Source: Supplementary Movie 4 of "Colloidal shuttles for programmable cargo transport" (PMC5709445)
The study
The authors build magneto-dielectric particles, which they call colloidal shuttles, and test how external electric and magnetic fields affect these particles and smaller objects ("cargo") suspended around them. An electric field is distorted near a shuttle, which can exert dielectrophoretic forces on nearby objects; a magnet acts on the superparamagnetic shuttle.

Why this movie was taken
It is the test with living cargo, Escherichia coli labelled with the fluorescent protein mTurquoise2, in deionized water. The shuttle is a superparamagnetic polystyrene sphere, catalogue size 4.69 µm. Fluorescence microscopy, single view; red-orange is most likely the shuttle and green the bacteria (colours inferred, not stated for this movie). The sample lies between two parallel transparent electrodes about 60-120 µm apart; the AC field is 1 MHz, about 0.05 V/µm when on, and is switched during the film. A permanent magnet is also used. Grey on-screen captions name the experimenters' steps, sometimes on black title cards. No clock or scale bar is visible in the frames supplied; frame interval not stated.

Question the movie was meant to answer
How do the bacteria and the shuttle behave, relative to each other and over time, as the applied fields are changed?

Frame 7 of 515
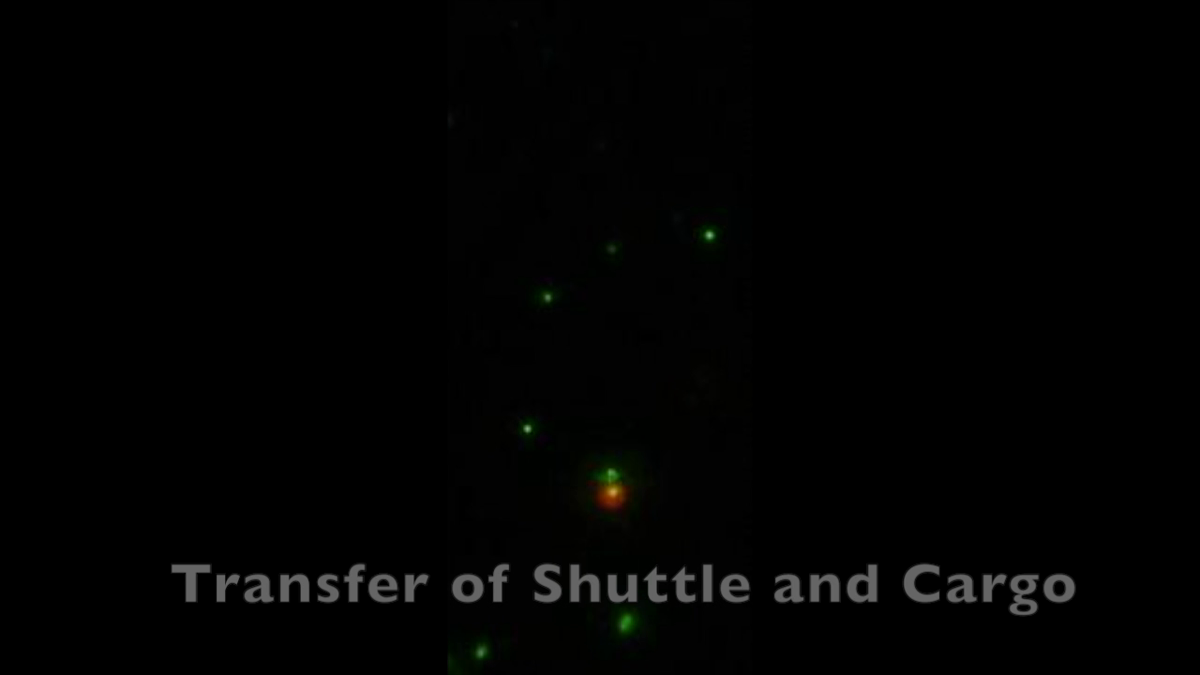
The system pairs living cargo with a synthetic carrier: E. coli, rods roughly 1 by 2 µm filled with mTurquoise2, and a superparamagnetic polystyrene sphere a few cell lengths across. Each bacterium is an ion-rich, conductive cytoplasm wrapped in a thin insulating membrane. At 1 MHz, an AC field can largely couple through that membrane, so in dilute media E. coli usually polarizes more strongly than its surroundings and is drawn to high field, while polystyrene polarizes less than water (shown at 2 MHz in PMC6175930). A weakly polarizable sphere concentrates the field around its equator, the rim seen when looking along the field, so simple theory puts the cells there; its poles, seen as the face, would be favoured only if sphere and cell had contrast of the same sign, or if rod shape changes the balance. The magnet, by contrast, pulls only the shuttle, so cells should travel with it only if something holds them there. The experiment probes whether that hold is strong enough for transport and whether it depends on the field.

Here, one bacterium already sits against the shuttle's side and a second bright mTurquoise2 spot lies over its face, probably another cell above or below the sphere. Dielectrophoretic capture, sticking or chance overlap could all look like this. Other cells lie scattered several shuttle diameters away, apparently unattached. Most look like compact points, perhaps rods standing end-on along the field, or simply poorly resolved. The caption announces transfer, but one frame cannot show motion, field state or cell viability; the fluorescence shows only that the cells contain the reporter.

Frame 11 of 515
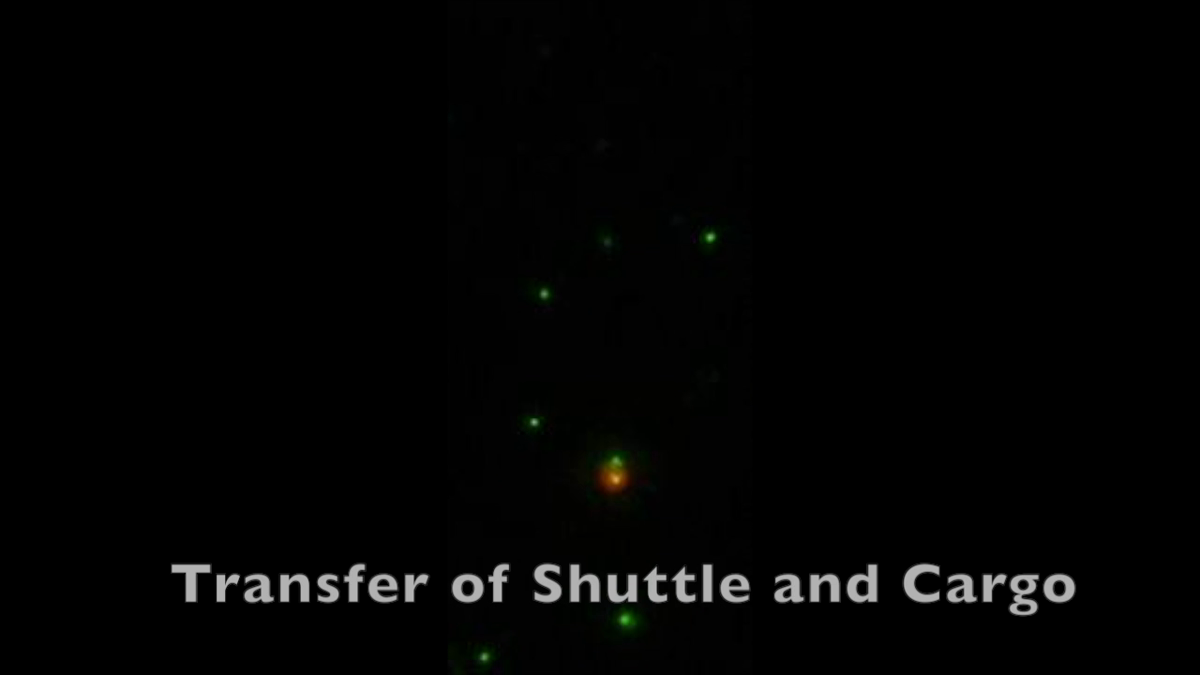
The shuttle and its bacteria advance together by roughly two-thirds of a shuttle diameter, and both cargo signals, one at the leading rim and one over the sphere's face, keep their places. Free neighbours shift less, by about a third of a shuttle diameter or less, and in different directions, so bulk flow or stage drift cannot easily explain the advance. Thermal jostling should move small cells more than this larger sphere, so the shuttle is probably being pulled by the magnet. E. coli has no comparable magnetic response, so its co-movement supports a real attachment over chance overlap. The sphere could simply be pushing the cell in front of it, but pushing does not explain the one over its face. Dielectrophoretic holding and sticking cannot yet be separated.

The rim cell's mTurquoise2 signal becomes more compact, perhaps as it tilts or changes focal depth. Behind the shuttle, a free bacterium goes from an oblique rod to a rounder spot, consistent with turning end-on along the field or simply tumbling. The whole change is effectively one step, so sustained transport remains to be shown.

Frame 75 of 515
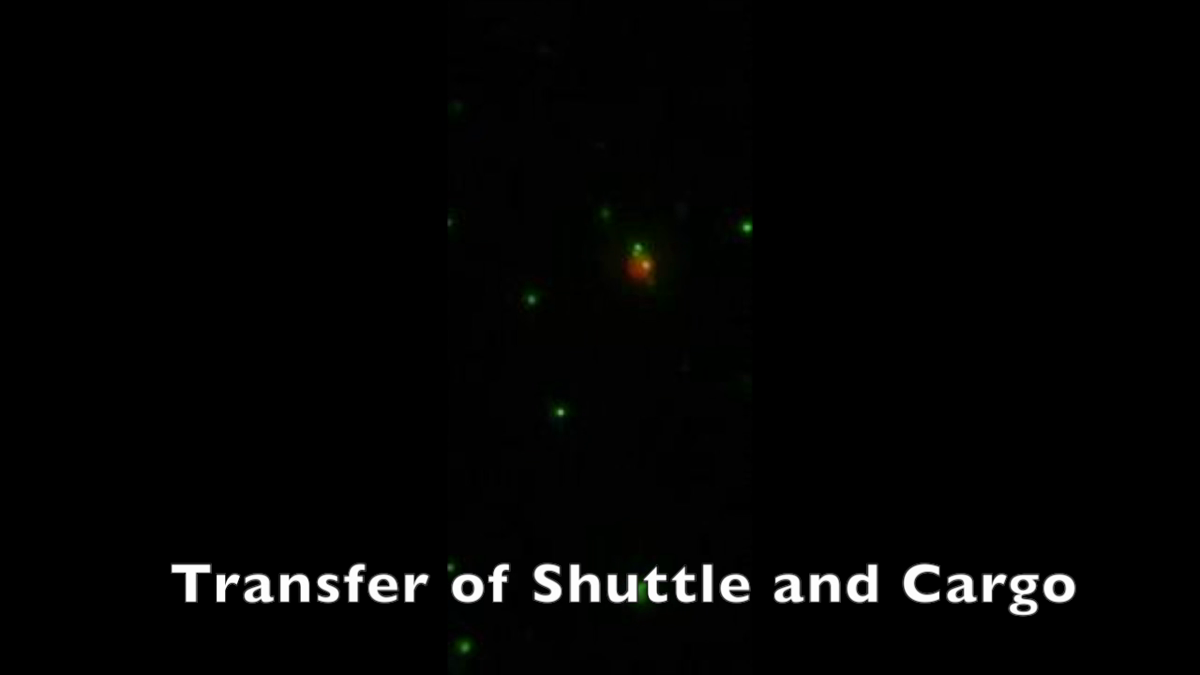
The shuttle now carries its bacterial cargo steadily, covering about eight of its own diameters (roughly 40 µm from the catalogue size) at a nearly even pace, as expected when magnetic pull is balanced by viscous drag. Free bacteria wander at most about one and a half shuttle diameters, in different directions, so bulk flow cannot account for the transport.

The cargo occupies two places throughout: the leading rim, and the sphere's face, where a bright mTurquoise2 spot persists, so at least two cells are probably aboard. A loose cell merely pushed from behind should tend to slip around the sphere with the oncoming water, and a cell above or below the sphere would not be pushed at all, so their persistence favours a real hold, whether dielectrophoretic or sticky. The face position is near a pole rather than the equator where simple theory puts strongly polarized cells, so the trapping site may be broader than expected. The two spots shift their arrangement as they travel, which looks like cells moving within a trap rather than rigidly glued.

The shuttle passes free cells about three to four diameters away without collecting them, consistent with dielectrophoretic attraction that falls off steeply with distance. Only switching the field off can separate trapping from adhesion.

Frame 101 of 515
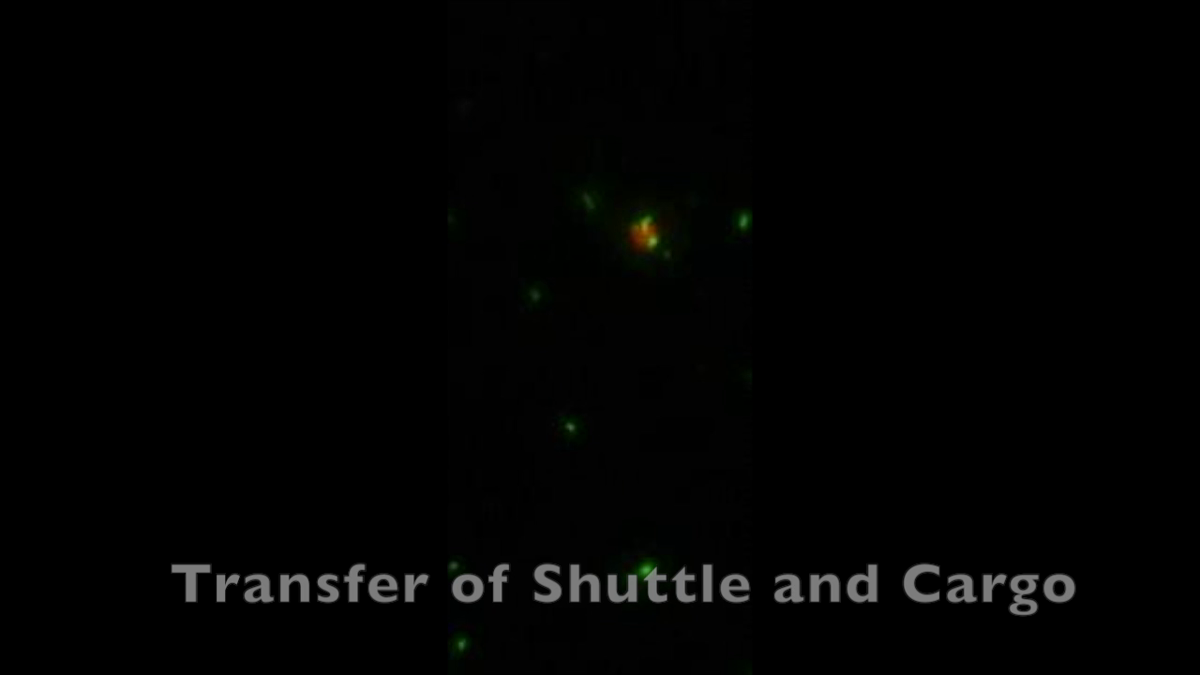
The magnetic drive seems to be weakening. The shuttle slows to roughly a quarter of its initial pace and moves only a little over one diameter in all. At this scale viscosity stops a particle almost as soon as the force goes, so slow creep means a small remaining pull.

By the end, the free bacteria nearest the shuttle on either side change from points to short rods, and another free cell dims. These separate cells stay compact until just before, so a shared cause is likely. Probably the AC field has been cut, freeing the cells from end-on alignment to tumble. Chance tumbling or a focus shift remains possible.

The cargo still looks like at least two cells: a rod lies across the leading side, and the bright spot over the sphere's face has moved out toward its flank. A fainter spot lies just beyond the rim, possibly a cell loosening. The cargo has not clearly left, but Brownian escape takes time, so adhesion is still untested.

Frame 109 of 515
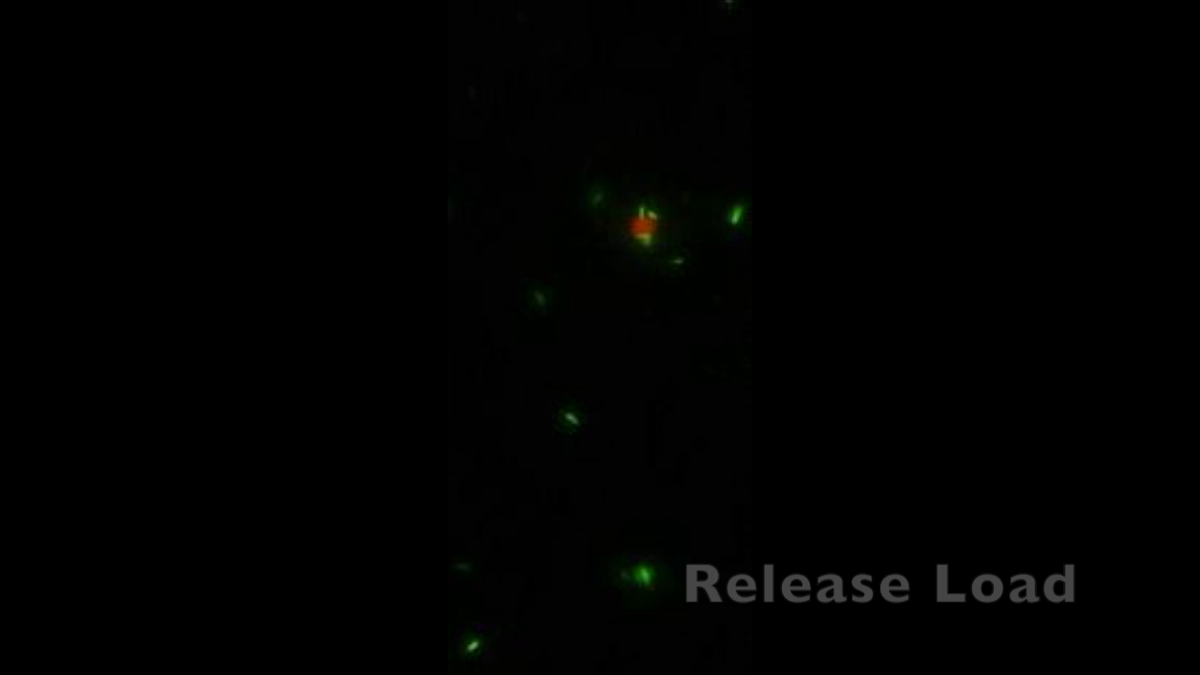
The shuttle is beginning to lose its hold on the bacteria, most likely because the AC field is now off, as the "Release Load" caption implies. The cell that hovered just beyond the rim drifts out to nearly two shuttle diameters from its centre and now shows as a rod. The shuttle itself shifts only about a third of a diameter, so the cell is leaving rather than being left behind. The mTurquoise2 signal over the sphere's face also falls to roughly half, as the cells there move out toward the rim.

Free bacteria across the field also become rods, pointing in different directions. That strengthens the idea that they have lost end-on alignment and are tumbling; a new in-plane torque should align them alike.

The remaining cargo spreads into about three rod-like cells, two on the sphere's leading side and one at its rear, so my earlier count of two was probably low. Their rearrangement argues against rigid gluing. They stay close, though: removing the trap pushes nothing away, so Brownian motion, or swimming if the cells are motile, must separate them. Weak adhesion of these cells remains possible.

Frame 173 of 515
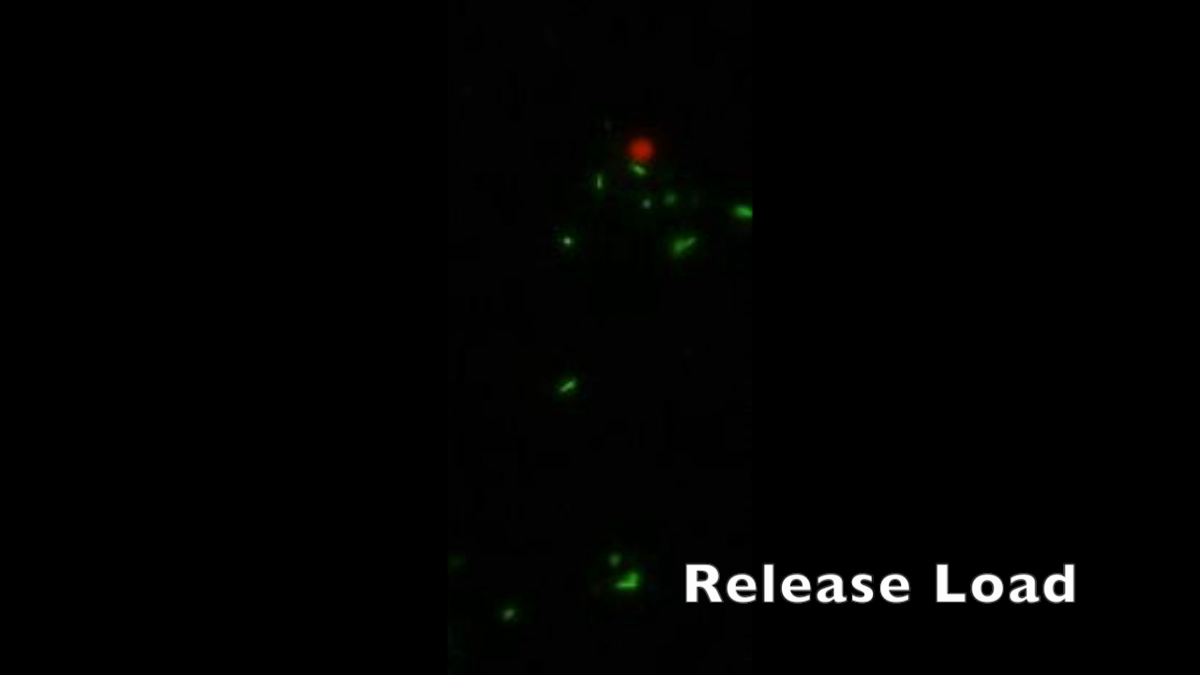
The shuttle is unloading: it moves about three of its own diameters onward, and most of the former cargo stays behind. A cell that was ahead of it is passed without being collected. The bacteria have probably lost their dielectrophoretic hold while the magnet still pulls the shuttle, so adhesion was not what carried most of them. Rods keep swinging between different orientations and end-on points, as expected for tumbling without an aligning field. One rod makes the loss of hold plain: it starts at the leading side and barely advances while the sphere slides past it by about one and a half diameters, so it crosses the face, where a cell had ridden along earlier, and ends up at the rear.

The shuttle creeps at first, then approaches its earlier transport pace, so the magnetic drive was only temporarily weak. I also overlooked that the departing shuttle itself can separate the cells.

That rod then trails at the rear edge and follows the final advance, through weak sticking, wake entrainment or chance. Two nearby free cells drift one to two diameters the same way, so some local flow is possible, but others barely follow.

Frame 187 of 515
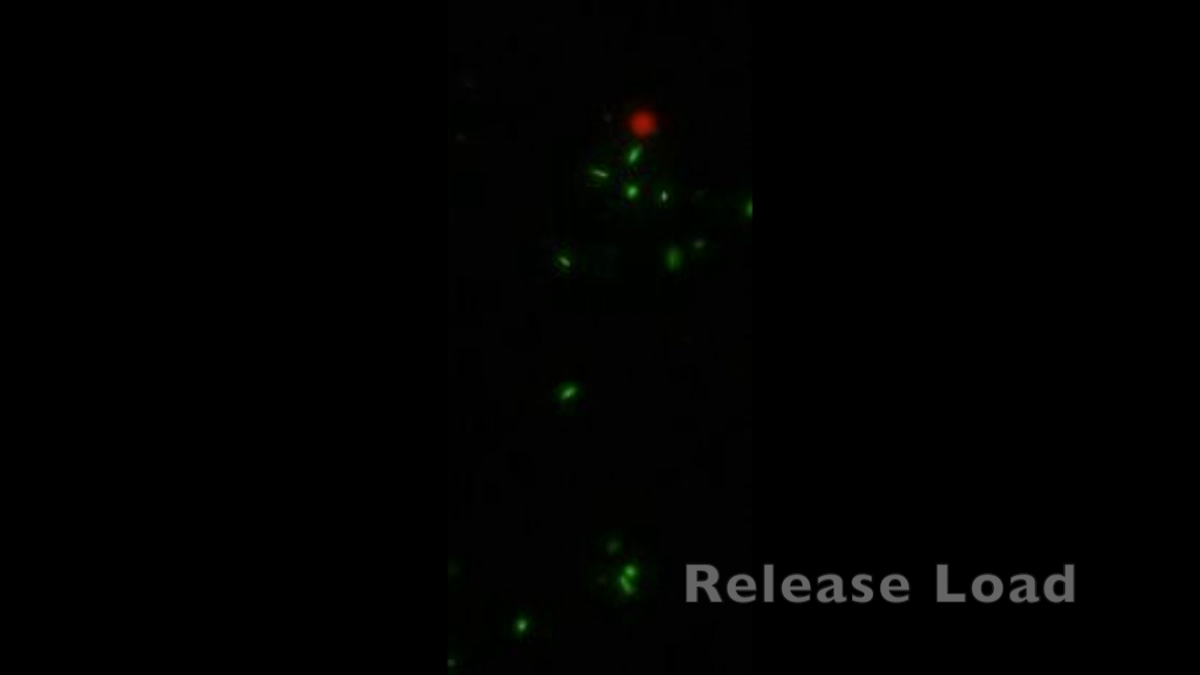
The last trailing bacterium is coming loose. The shuttle advances about one of its own diameters, while the rod at its rear covers little more than half that distance and turns, opening a gap behind the sphere. A glued cell should have kept its contact point, so I now favour drag in the shuttle's wake, or chance, over the sticking I suggested earlier. The hold therefore looks reversible for essentially all the visible cargo, as expected if the AC field supplied it.

The released cells are now just Brownian particles. They turn through different angles and shift by up to about a shuttle diameter in different directions, with no common current or clear swimming runs. Farther behind the shuttle, one elongated signal resolves into two cells drifting apart. Division would need far longer, so they probably overlapped, or had been held by field-induced dipole attraction that is now gone. Rotation and drift alone do not show whether the cells are alive.

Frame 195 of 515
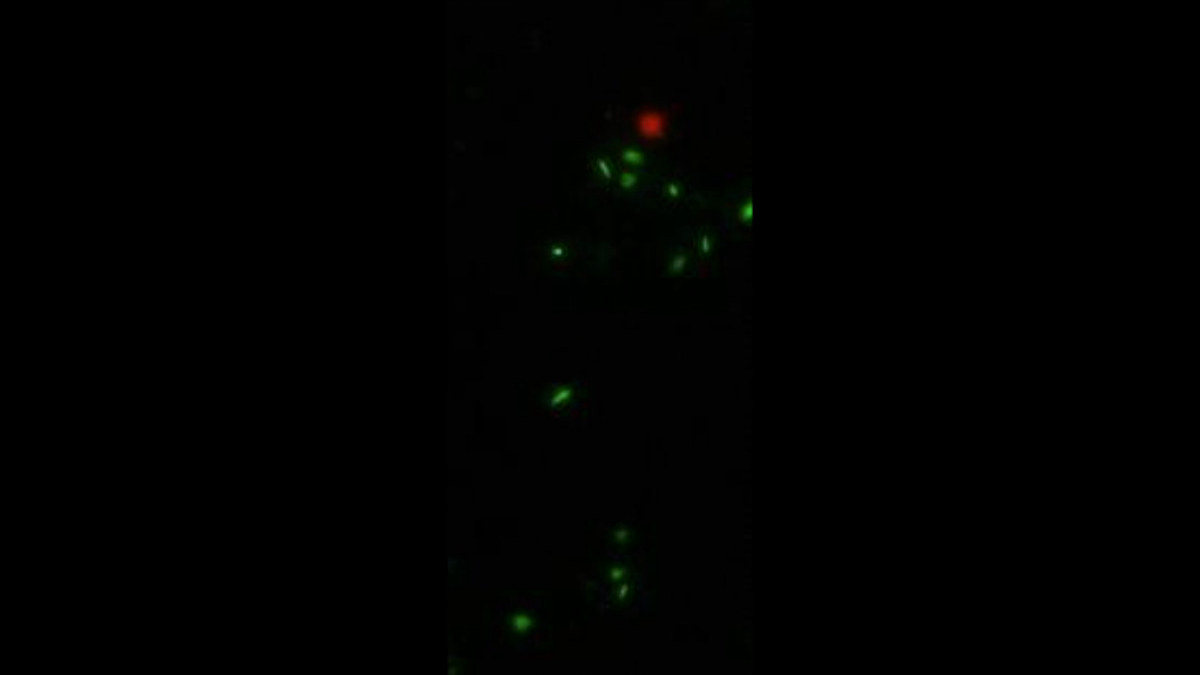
The released bacteria remain free beside the shuttle, so the AC field is probably still off. The shuttle has almost stopped advancing: it shifts only about a third of its diameter, mostly sideways to its earlier path. That leaves little net magnetic pull, and thermal motion or a weak sideways force could explain the rest.

This pause makes a useful control, because the shuttle is no longer leaving the cells behind. Three stay within roughly one to three shuttle diameters of its centre, yet none returns to its rim or face. The former trailing rod turns nearly broadside and its gap widens slightly, further weakening the case for sticking. Another cell moves nearer without docking, so proximity alone does not amount to capture.

Elsewhere one rod becomes a point while another cell becomes a clear rod, with no shared orientation or drift, as expected for Brownian tumbling without field alignment. The two cells far behind keep separating, confirming they are distinct and not adhering to each other.

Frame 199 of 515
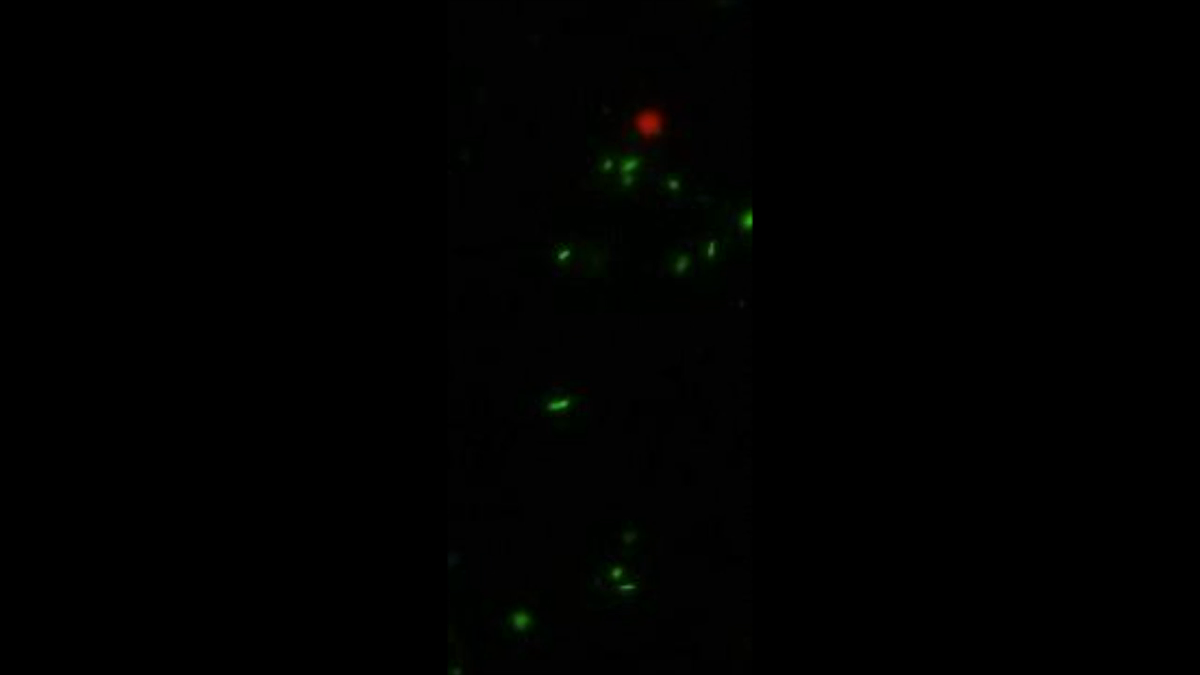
The bacteria are still free and tumbling beside a shuttle that is now almost at rest, so the AC field most likely remains off and the magnet gives little net pull. The former trailing rod slips about a quarter of a shuttle diameter farther from the sphere and turns oblique, and no cell docks, extending the control in which closeness alone brings no capture.

Rotation stays uncoordinated: one rod beside the shuttle shrinks to a point while an end-on cell nearby lies down into a short rod, opposite turns that a restored aligning field should not produce. In the distant pair, one rod swings to nearly crosswise as its neighbour hardly moves. Their gap no longer grows, so the steady separation I described was probably just random wandering, though they still turn independently.

The cells' mTurquoise2 signal dips while the shuttle's hardly changes, most likely because rods turn and shift in depth; it is too small and brief to mean that the bacteria lose reporter.

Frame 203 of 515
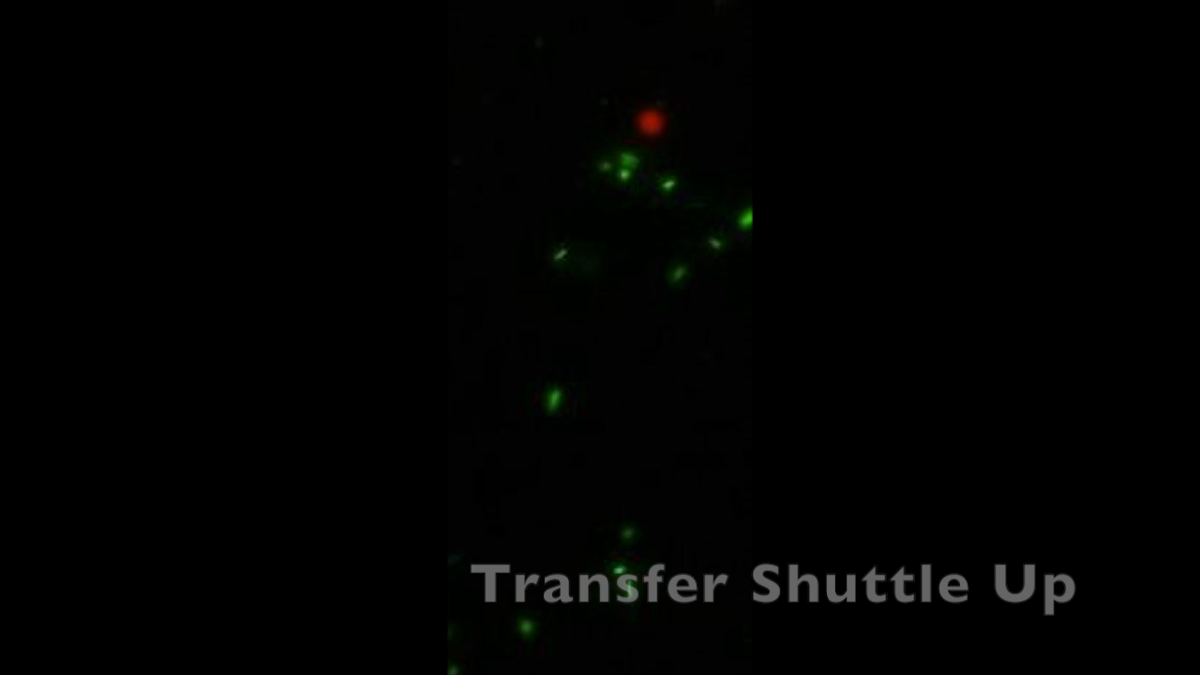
The bacteria are still free and reorienting at random, so the AC field most likely remains off. Several stay visible as in-plane rods rather than standing end-on together: the isolated rod behind the shuttle swings from nearly crosswise to nearly lengthwise, one farther to the side turns oblique, and a compact cell near the shuttle lies down into a short rod. The cells shift by less than about half a shuttle diameter, in different directions, which fits thermal motion better than flow or swimming runs.

The shuttle moves only about a tenth of its diameter and none of the cells behind it docks. The caption announces upward transfer, but the magnet is not yet producing a visible advance. If it now pulls the shuttle away with these cells left behind, that will test magnetic transport without the trap.

All this change comes in one step between two recorded images, so it gives no rates. The cells' mTurquoise2 signal returns to its earlier level in the same step, so the brief dip came from rods turning or shifting in depth and not from reporter loss.

